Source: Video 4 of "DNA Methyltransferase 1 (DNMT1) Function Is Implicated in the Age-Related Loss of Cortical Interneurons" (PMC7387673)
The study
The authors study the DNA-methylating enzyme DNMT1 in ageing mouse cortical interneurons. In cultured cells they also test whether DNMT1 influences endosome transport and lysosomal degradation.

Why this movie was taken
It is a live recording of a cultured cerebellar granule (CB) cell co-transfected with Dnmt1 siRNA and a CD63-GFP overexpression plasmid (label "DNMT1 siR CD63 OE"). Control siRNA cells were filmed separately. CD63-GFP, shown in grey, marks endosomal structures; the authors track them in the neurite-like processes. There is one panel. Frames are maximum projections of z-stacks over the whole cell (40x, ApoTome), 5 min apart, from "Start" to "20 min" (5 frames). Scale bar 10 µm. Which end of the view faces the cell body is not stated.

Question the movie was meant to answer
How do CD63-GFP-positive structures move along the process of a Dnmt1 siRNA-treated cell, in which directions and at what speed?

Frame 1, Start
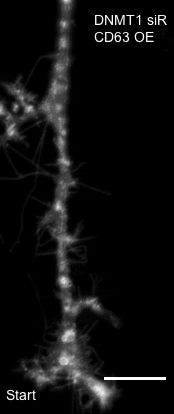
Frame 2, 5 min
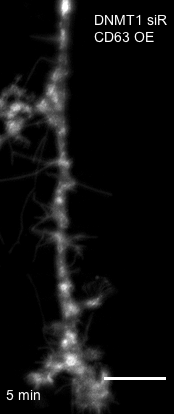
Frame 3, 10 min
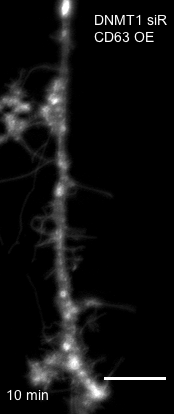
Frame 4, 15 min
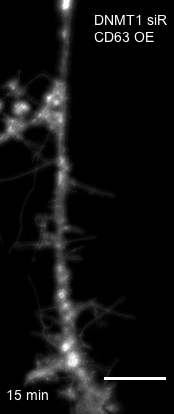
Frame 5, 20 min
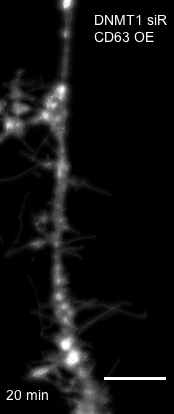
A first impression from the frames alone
Two large CD63 compartments converge, brighten and lose their hollow or lumpy appearance. Seen: their spacing falls from about 4 to 2.5 µm. The round body starts as a disc with a brighter rim about 1.5 µm across, is larger and mottled at 15 min, and is saturated at 20 min. The neighbour changes from a lumpy mass to a compact punctum beside a fading mass, then to one bright body. The apparent enlargement of the round body precedes saturation, so clipping alone does not explain it. Inference: smaller CD63 organelles may be docking or fusing with it, or intraluminal CD63 vesicles may be accumulating. This could matter for the lysosomal degradation question, because gathering without clearance would look like this. Packing in depth within the projection is the main alternative.

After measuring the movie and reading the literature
Two bright endosome bodies gather and brighten
In one Dnmt1-knockdown cell, two CD63-marked bodies near the splayed end of a process come closer and brighten over 20 minutes, but single-colour images five minutes apart cannot tell fusion from crowding.

No file here can test fusion: one colour, maximum projections, five frames 5 min apart, one pair in one cell. What follows is what can be seen.

CD63 marks late endosomes and multivesicular bodies. Two conspicuous CD63-GFP bodies lie where the process splays out, and the first reader saw them converge, swell, brighten and lose a hollow or lumpy look.

The approach is real: 4.04 to 2.45 µm in 15 min, then no further. The upper body does the travelling along the shaft, and 3 of 3 tracked puncta just above it move the same way by 1.4-2.2 µm while the shaft outline barely shifts. One punctum higher up goes 4.8 µm in the opposite direction, so this is local organelle movement, not drift. Speeds are within the range plotted in Figure 5E. Which way is the cell body is inferred.

The lower body brightens before clipping: flux rises about 45% by 10 min while a shaft punctum fades. The upper body becomes compact and bright-centred, but its flux does not rise before the clipped last frame. The lower body grows by 15 min, about 30% on the long axis and 16% on the short one at 60% height. That leans toward a compartment lying alongside it without excluding swelling. The hollow claim fails: 2 of 8 rim sectors exceed the centre at the start, against 8 of 8 for a synthetic shell, and 5 of 8 at 15 min. The smooth white look at 20 min is clipping.

I favour transport plus crowding, but modestly. A gain in the bodies matched by loss around them appears in 2 of 4 intervals; the first interval shows everything gaining, which points to thickness, focus or inflow. The side hillock brightens too, and the end changes shape throughout.

The whole event appears in 0 of 3 other movies. In control Video_2 one spot brightens as another fades, possibly a relocation. In knockdown Video_3 one cluster tightens while losing signal. Nothing links the event to Dnmt1 loss.

Clustering, kissing and fusion of late endocytic organelles are well described, and resolved fusions can take 20-50 s, below this frame interval. The source paper measures velocity only; its EGF/LAMP1 assay points to more lysosomal targeting, not stalled clearance. Unsaturated z-stacks every few seconds with a lumenal marker would decide. Low interest.

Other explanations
1. Docking or fusion of smaller CD63 organelles with either body: about 0.20. For: flux gain and growth of the lower body before heavy clipping; lobe to single spot in the upper. Against: the two named bodies are still 2.45 µm apart and resolved at 20 min; upper-body flux does not rise before frame 5. Late-endosome fusions in another cell type take 20-50 s, so a 5 min interval would miss them.
2. Local thickening, retraction or focus change of the splayed end: about 0.20. For: the fan and branches change shape every frame, the side hillock also brightens (top percentile 141 to 239), and Laplacian sharpness falls from 13.3 to 9.3. Against: the shaft outline signal is constant and nearby shaft puncta do not brighten together (core 119 to 155, 205 to 174, 160 to 154).
3. Intraluminal CD63 filling a hollow body: about 0.03. Against: no hollow at the start, in a test that finds a synthetic shell every time.
4. Display clipping alone: about 0.02. It explains the flat white look in frame 5, not the earlier changes.
5. Gathering because lysosomal clearance fails: untestable here; no degradation marker.

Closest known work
Nearest opened: PMC5026700 (passages): live kissing and fusion of late endosomes with lysosomes, with several lysosomes often close to an endolysosome. Same: late endocytic bodies clustering. Differs: NRK cells, two-colour content and hydrolase reporters. What is left as new here is only an unresolved example in one Dnmt1-knockdown process.
PMC7387673 (opened, source): same movies; velocities only.
PMC11498936 (opened, passages): resolved late-endosome fusion in 20-50 s, in yolk sac endoderm with huge vesicles.
PMC8186482 (opened, passages): tethered late endocytic organelles in HeLa SNARE knockouts, distinguished by electron microscopy.
PMC11103404 (opened, passages): CD63 filling endosomes enlarged by active Rab5; not this movement.
PMC10035078 (search abstract only): bidirectional dendritic late endosomes.
The searches found no paper describing this event in Dnmt1-depleted cells.

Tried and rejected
The rim-search score failed its own positive control (negative on a shaft punctum that looks ring-like) and was replaced by the sector test, which was checked on synthetic shells and discs. My earlier claim of growth on one axis only was weakened by model-free axes, which show some short-axis growth. My earlier reading of Video_2 as a clear repeat was withdrawn after the opposite spot was measured. Pair-wide 50%-flux area shows no clear net compaction (5.6, 7.1, 5.8, 5.9, 5.4 µm²). Fitted volumes were too model-dependent to use.

